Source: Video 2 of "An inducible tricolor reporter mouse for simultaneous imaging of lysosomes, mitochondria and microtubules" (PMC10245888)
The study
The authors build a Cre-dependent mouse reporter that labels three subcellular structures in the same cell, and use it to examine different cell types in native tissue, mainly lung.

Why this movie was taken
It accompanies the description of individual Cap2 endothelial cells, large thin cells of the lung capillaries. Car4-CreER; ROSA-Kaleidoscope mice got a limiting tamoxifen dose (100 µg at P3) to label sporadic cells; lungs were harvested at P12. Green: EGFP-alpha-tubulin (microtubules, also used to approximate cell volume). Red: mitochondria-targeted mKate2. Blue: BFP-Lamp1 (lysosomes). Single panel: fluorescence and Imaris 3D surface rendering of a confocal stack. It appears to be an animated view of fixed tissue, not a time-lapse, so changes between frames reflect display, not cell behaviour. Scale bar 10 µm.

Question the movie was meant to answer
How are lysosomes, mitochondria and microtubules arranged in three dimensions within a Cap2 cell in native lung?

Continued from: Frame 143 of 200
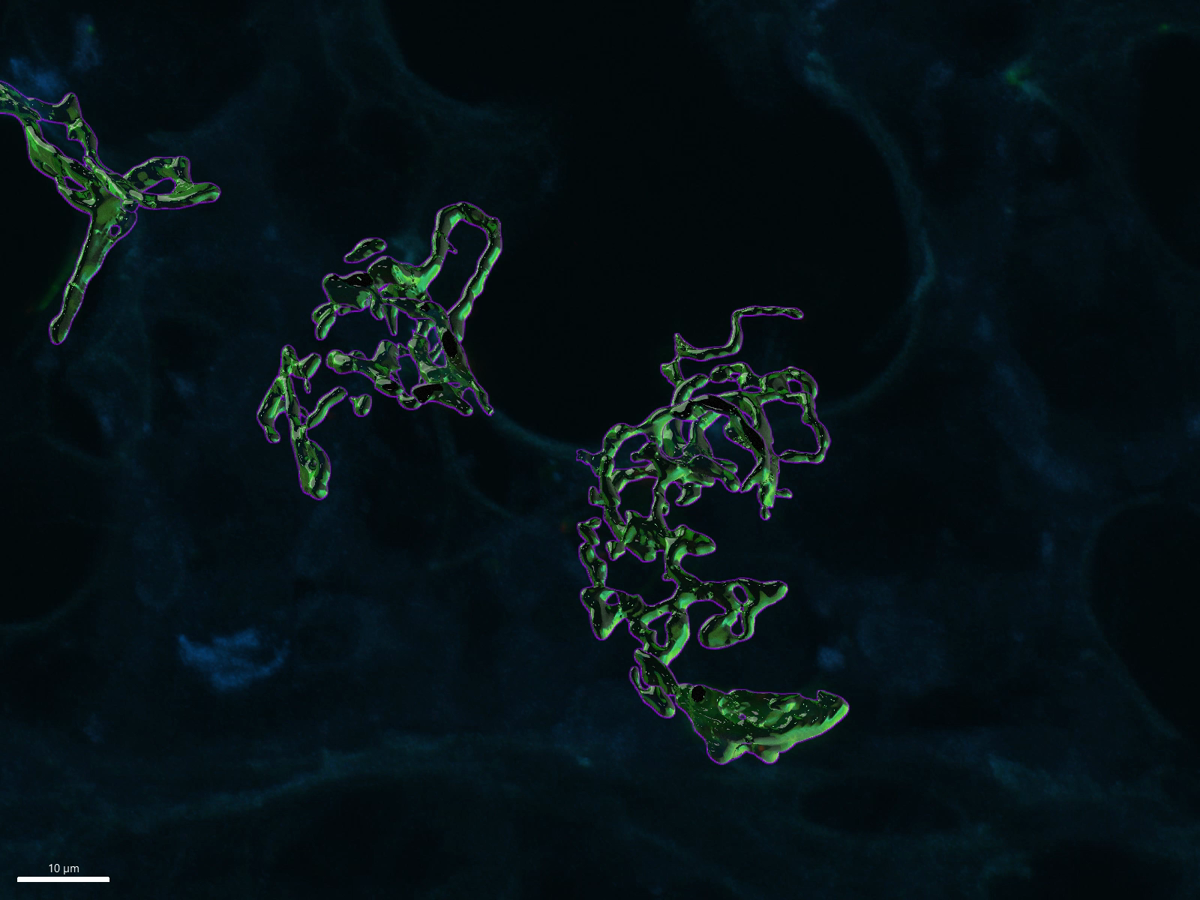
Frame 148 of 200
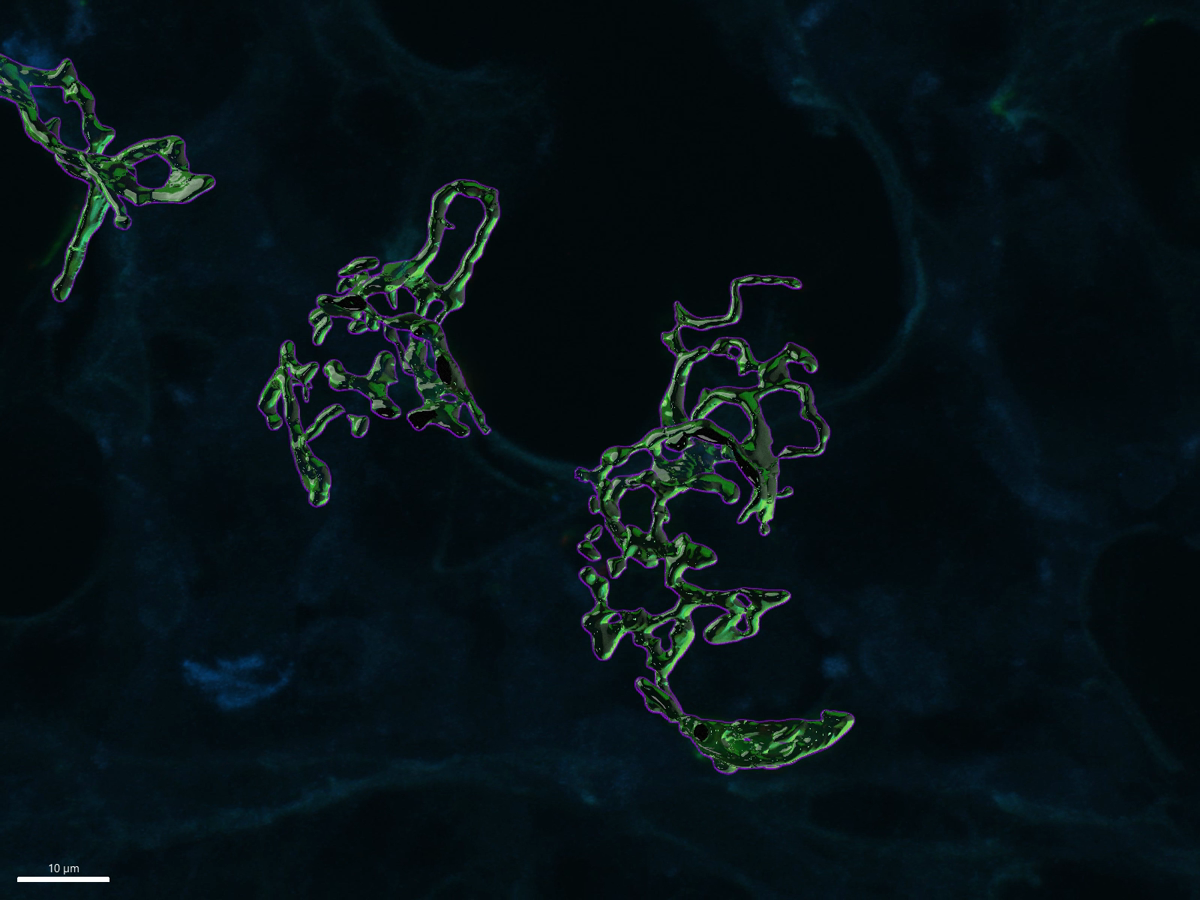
The fixed cell is unchanged; as the view keeps swinging back, its net unfolds from about 41 to 48 µm beyond the body, and the crowded far strands separate into distinct arches with openings between them. The kinked fine process now joins the net through a clear stalk several micrometres long, so it is more securely part of this cell. The side-branch loop stays open, again fitting a true pore.

The midway opening shows a break in its outer rim, where small pieces lie unconnected. The cytoplasm there is probably too thin or tubulin-poor to cross the surface threshold, so I cannot call that loop fully closed.

The body narrows from about 8 to 6 µm and most of its marginal lobes merge into its outline. They therefore lie at other depths, and axial blur may have exaggerated them. A labelled fragment beyond the neighbouring network also opens from a slit into a rounded loop, suggesting that perforation is shared by other labelled cells. Organelles remain mostly hidden.

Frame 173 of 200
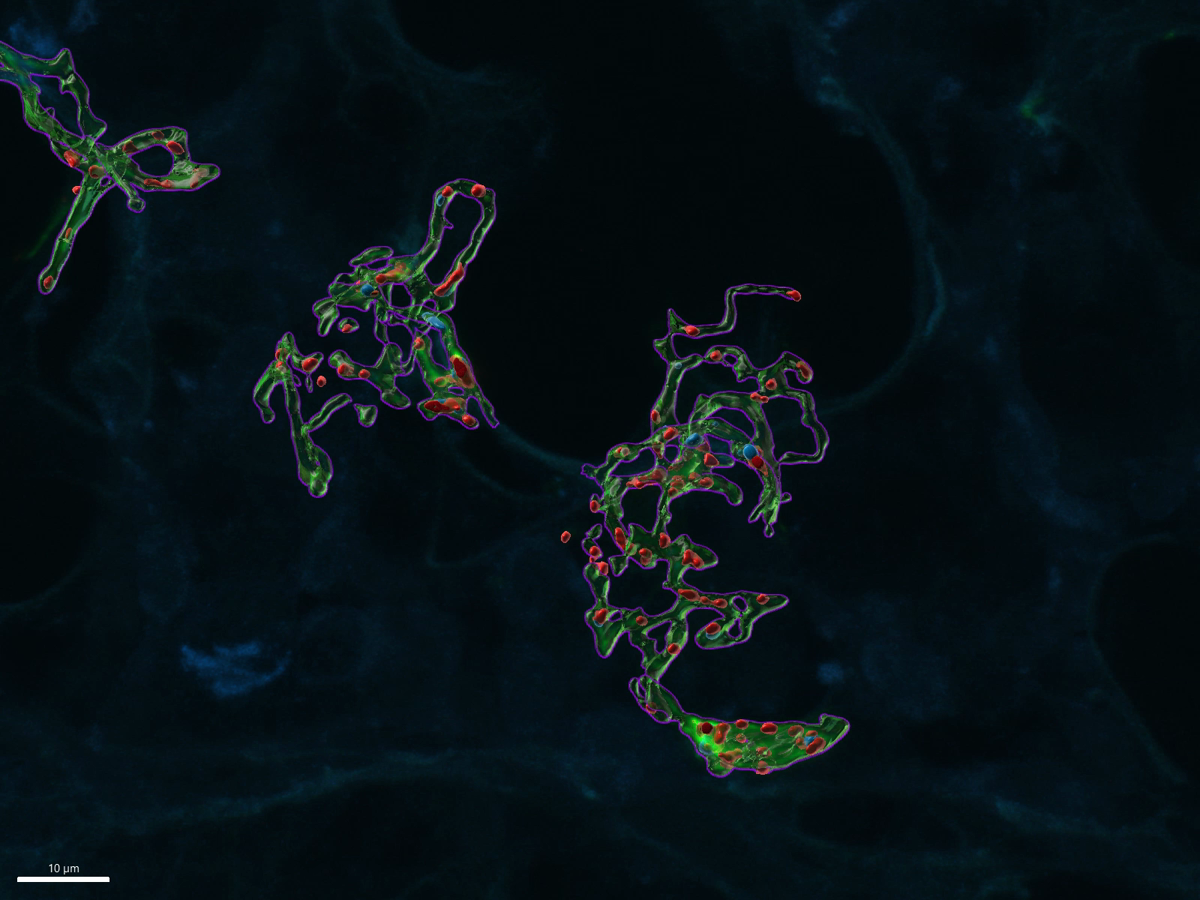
The fixed cell is unchanged; its tubulin-derived volume becomes translucent, then mitochondria and lysosomes are rendered inside it. Mitochondria occupy nearly every region as separate, mostly 1-2 µm pieces, nearly fifty of them visible: many in the body, one or a few along most arms, and one at the tip of the kinked process. Short mitochondria spread through the cytoplasm also occur in intact arterial endothelium [PMC6341391], though thresholding can break dim, continuous tubules into pieces. Those across the body could lie above or below the unlabelled nucleus.

Lysosomes are fewer and unequal. Two large rounded ones stand out midway, about 6 µm apart, and one still adjoins a mitochondrion. Smaller ones sit on the side branch and at the mesh corner near the neck, each against a mitochondrion, and in the far arms, where the dim BFP-Lamp1 spots lay. Several are tens of micrometres from the body, so degradative capacity is probably not confined to the perinuclear region.

Mitochondria also lie beside the broken rim, one about 2-3 µm outside the surface, suggesting untraced thin cytoplasm. The neighbouring network shares the dispersed mitochondria and lysosomes but has longer mitochondrial pieces at its thickenings, where earlier dark ovals now coincide with mitochondria, again arguing against pores there.

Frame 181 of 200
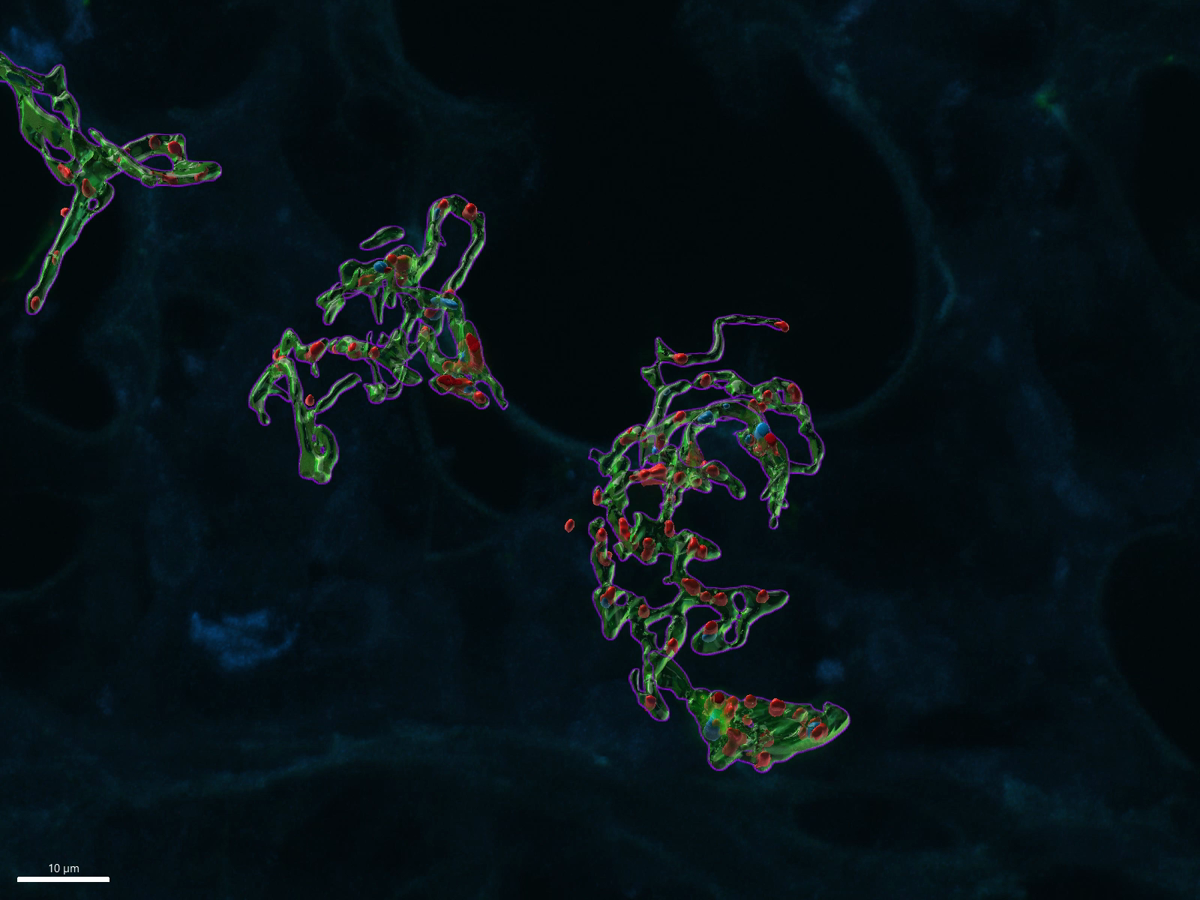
The fixed cell is unchanged, but as the view tilts its body broadens from about 6 to 9 µm and its organelles separate in depth. Several mitochondria now line one long margin, with others toward the opposite side and neck end. That fits a shell of cytoplasm around the unlabelled nucleus, although some pieces still cross the middle.

The BFP-Lamp1 lysosome at the neck end separates more clearly from the dense tubulin, and another remains beside a mitochondrion near the opposite tip. In the net, about eight lysosomes can now be told apart. One large one stays against its mitochondrion, the other lies within an arm; small ones on the side branch, at the mesh corner and next to the midway pair also keep touching or overlapping mitochondria. Persistence through the tilt favours real proximity, not necessarily membrane contact, and with so many mitochondria in narrow arms some pairs are expected by chance.

Midway, mitochondrial signal forms a piece about 3-4 µm long, so my 1-2 µm estimate may miss longer mitochondria, though overlap or axial blur could lengthen it. The lower rim fragments now look joined, placing their mitochondria inside an arm, but a gap remains above and one mitochondrion still lies outside the surface.

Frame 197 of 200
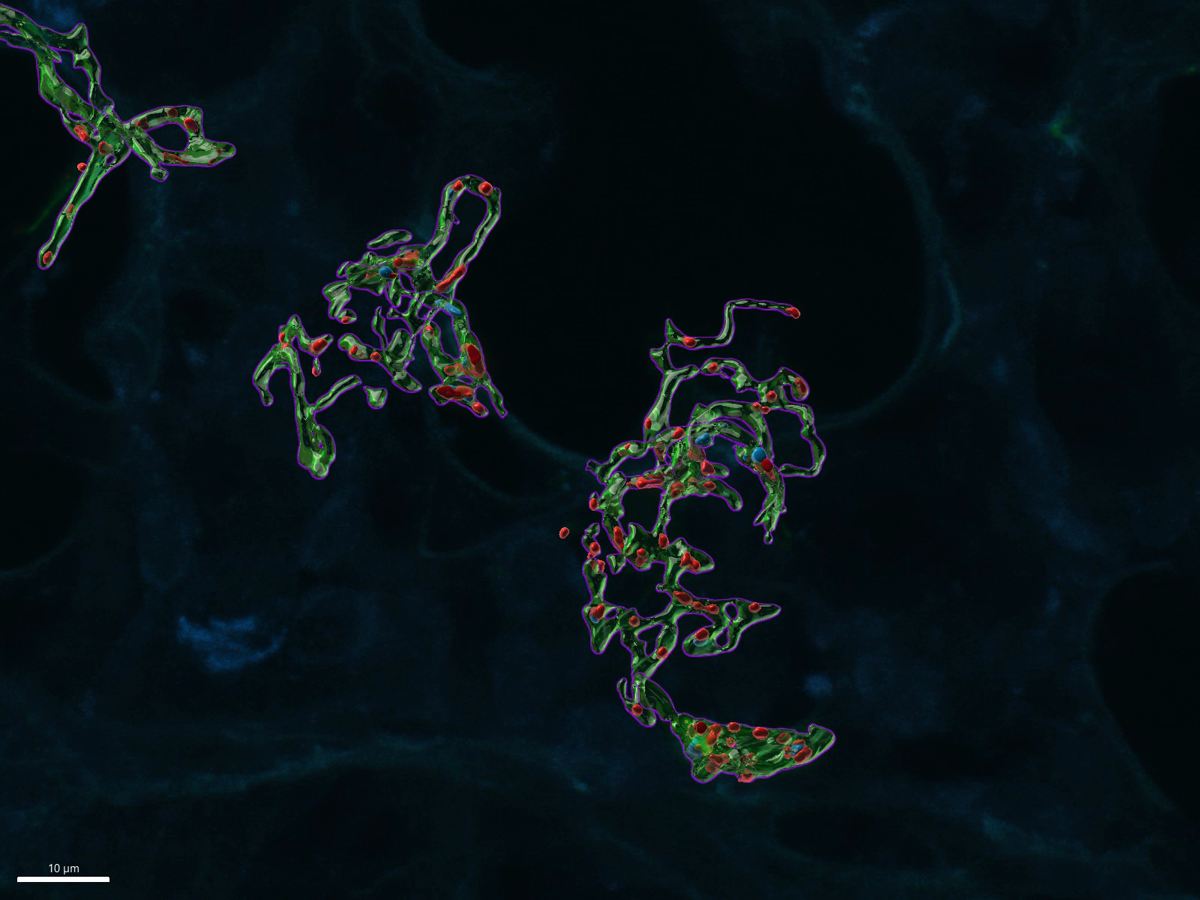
The fixed cell is unchanged; after a nearly still view, the tilt swings back, narrowing the body from about 9 to 7 µm while the net lengthens slightly. Organelle positions mostly hold: mitochondria still occupy the body and most arms out to the kinked process tip, the large midway lysosome stays against its mitochondrion with the second still about 6 µm away, and the small lysosomes on the side branch and at the mesh corner stay against theirs. In this cell, then, both organelles reach the thin periphery: mitochondria almost everywhere, lysosomes at several scattered sites.

The elongated midway mitochondrion now looks more like a row of shorter pieces, so overlap probably contributed to its length. In the neighbouring network, however, mitochondrial signal along one arch lengthens to about 4 µm, suggesting that a piece seen nearly end-on can hide its true length.

The lower rim fragments separate again, so the joining I saw at frame 181 was at least partly overlap. One mitochondrion remains outside the surface, still consistent with thin cytoplasm that tubulin signal failed to trace.

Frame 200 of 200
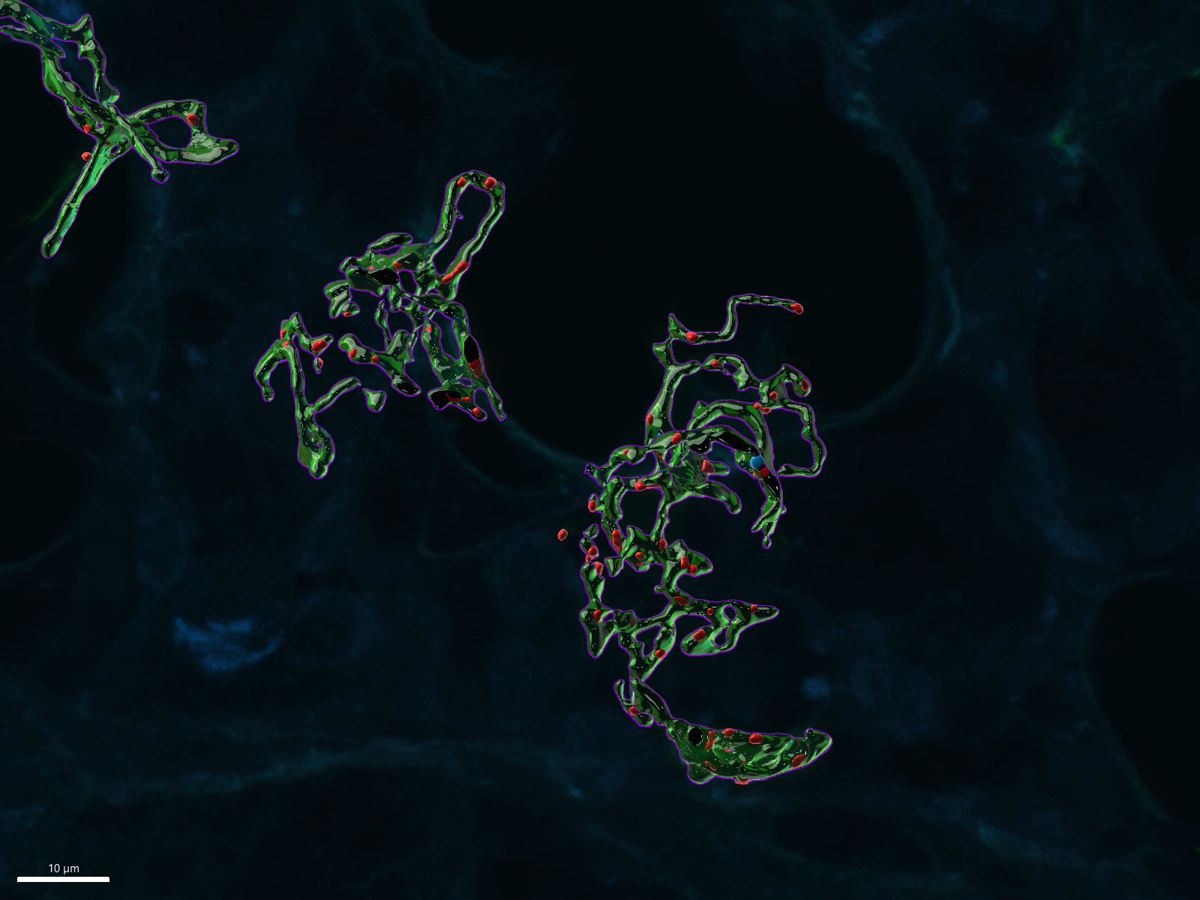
The fixed cell is unchanged, but its tubulin-derived surface turns opaque again, which separates organelles enclosed by that surface from those reaching or breaching it. In the body, the neck-end lysosome and many mitochondria disappear, while several mitochondria along the margins stay visible, consistent with a thin cytoplasmic shell around the unlabelled nucleus. In the net, many mitochondria still show on the arms, including the one at the kinked process tip. These arms are therefore probably little wider than the organelles they carry, though organelles displacing tubulin, or different thresholds for each label, could also make them protrude.

The large midway lysosome remains exposed beside its mitochondrion, whereas the second and the small lysosomes of the side branch and mesh corner are hidden within or behind their arms, which places them inside the traced cytoplasm. Dark patches return where organelles were just visible, including a mitochondrion at the body's neck end, again arguing against pores there. The isolated mitochondrion still lies outside the surface, so tubulin probably underestimates the thinnest cytoplasm. Overall, mitochondria spread widely through this probable Cap2 cell, while fewer, unequal lysosomes lie near the nucleus and at scattered sites far out.

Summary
This fixed P12 lung cell, probably a Cap2 cell, keeps a compact body, likely perinuclear, and extends thin, perforated cytoplasm along the alveolar wall, as fits the web-like shape reported for Cap2 cells [PMC12487676]. Nothing in it changes; frames differ only in viewing angle and display.

Tubulin alone (frames 1-67) shows a body about 16-17 µm long, densest at one pole, and a looped net reaching about 45 µm. Tilting reveals the net as curved and the body as a bent shell with a small looped process at another depth (frames 27-67), though axial blur exaggerates depth. The body-net link looked broken at frames 49-67, but a tubulin-lined neck at frame 76 favours one cell.

Organelle reporters appear at frame 68: mitochondria spread along the strands, while lysosomes are fewer, with three bright spots and several dim ones. The tubulin-derived surface (from frame 118) supports several true pores, and organelle rendering (frames 173-200) places mitochondria in most arms. Microtubules probably serve as tracks supplying this periphery, but fixed tissue cannot show transport.

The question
The movie answers this partly. Microtubules line the body and run through the neck into arms bordering pores (frames 33, 76, 117). Mitochondria are numerous, nearly fifty visible and mostly short pieces, in the body and most arms, out to a process tip (frames 117, 173, 200). Lysosomes are fewer and unequal: one near each end of the body, two large ones midway in the net, and about six small ones on the side branch, at a mesh corner and in the far arms (frames 68-117, 173-197). Several net lysosomes stay against mitochondria through repeated tilts.

Cell identity is inferred, the nucleus is unlabelled, and axial blur and surface thresholds limit claims about volume, mitochondrial length and contact. The smallest lysosomes are dim enough that some could be autofluorescent granules. One main cell cannot establish what is typical of Cap2 cells.

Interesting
First, several lysosomes in the net stay beside mitochondria, including a bright one tens of micrometres from the body (frames 76-200) and small ones on the side branch and at a mesh corner (frames 173-197). This could be local mitochondrial quality control or contact sites, or simply two common organelles sharing narrow arms. Proximity is fairly secure; function is speculative. Compare pair frequency with positions randomized inside the arms across many cells, then use electron microscopy and a mitophagy reporter in live slices.

Second, tubulin is densest at the body's neck-facing pole, beside a lysosome (frames 1, 101, 117). This could be a polarized organizing centre feeding the net, or merely thicker cytoplasm. A centrosome need not be the source: in other endothelial cells, non-centrosomal microtubules stabilized by CAMSAP2 support polarized shape [PMC5898915]. The asymmetry is clear; the cause is uncertain. Stain pericentrin, CAMSAP2, Golgi and nuclei, alongside a cytosolic volume marker.

Third, one mitochondrion lies outside the tubulin surface near a broken rim, and others protrude from arms (frames 173-200). Tubulin may therefore underestimate the thinnest cytoplasm, making some pores or gaps misleading. I am moderately confident, although the isolated mitochondrion could belong to another cell. Membrane-targeted reporter labelling or volume electron microscopy would test this.

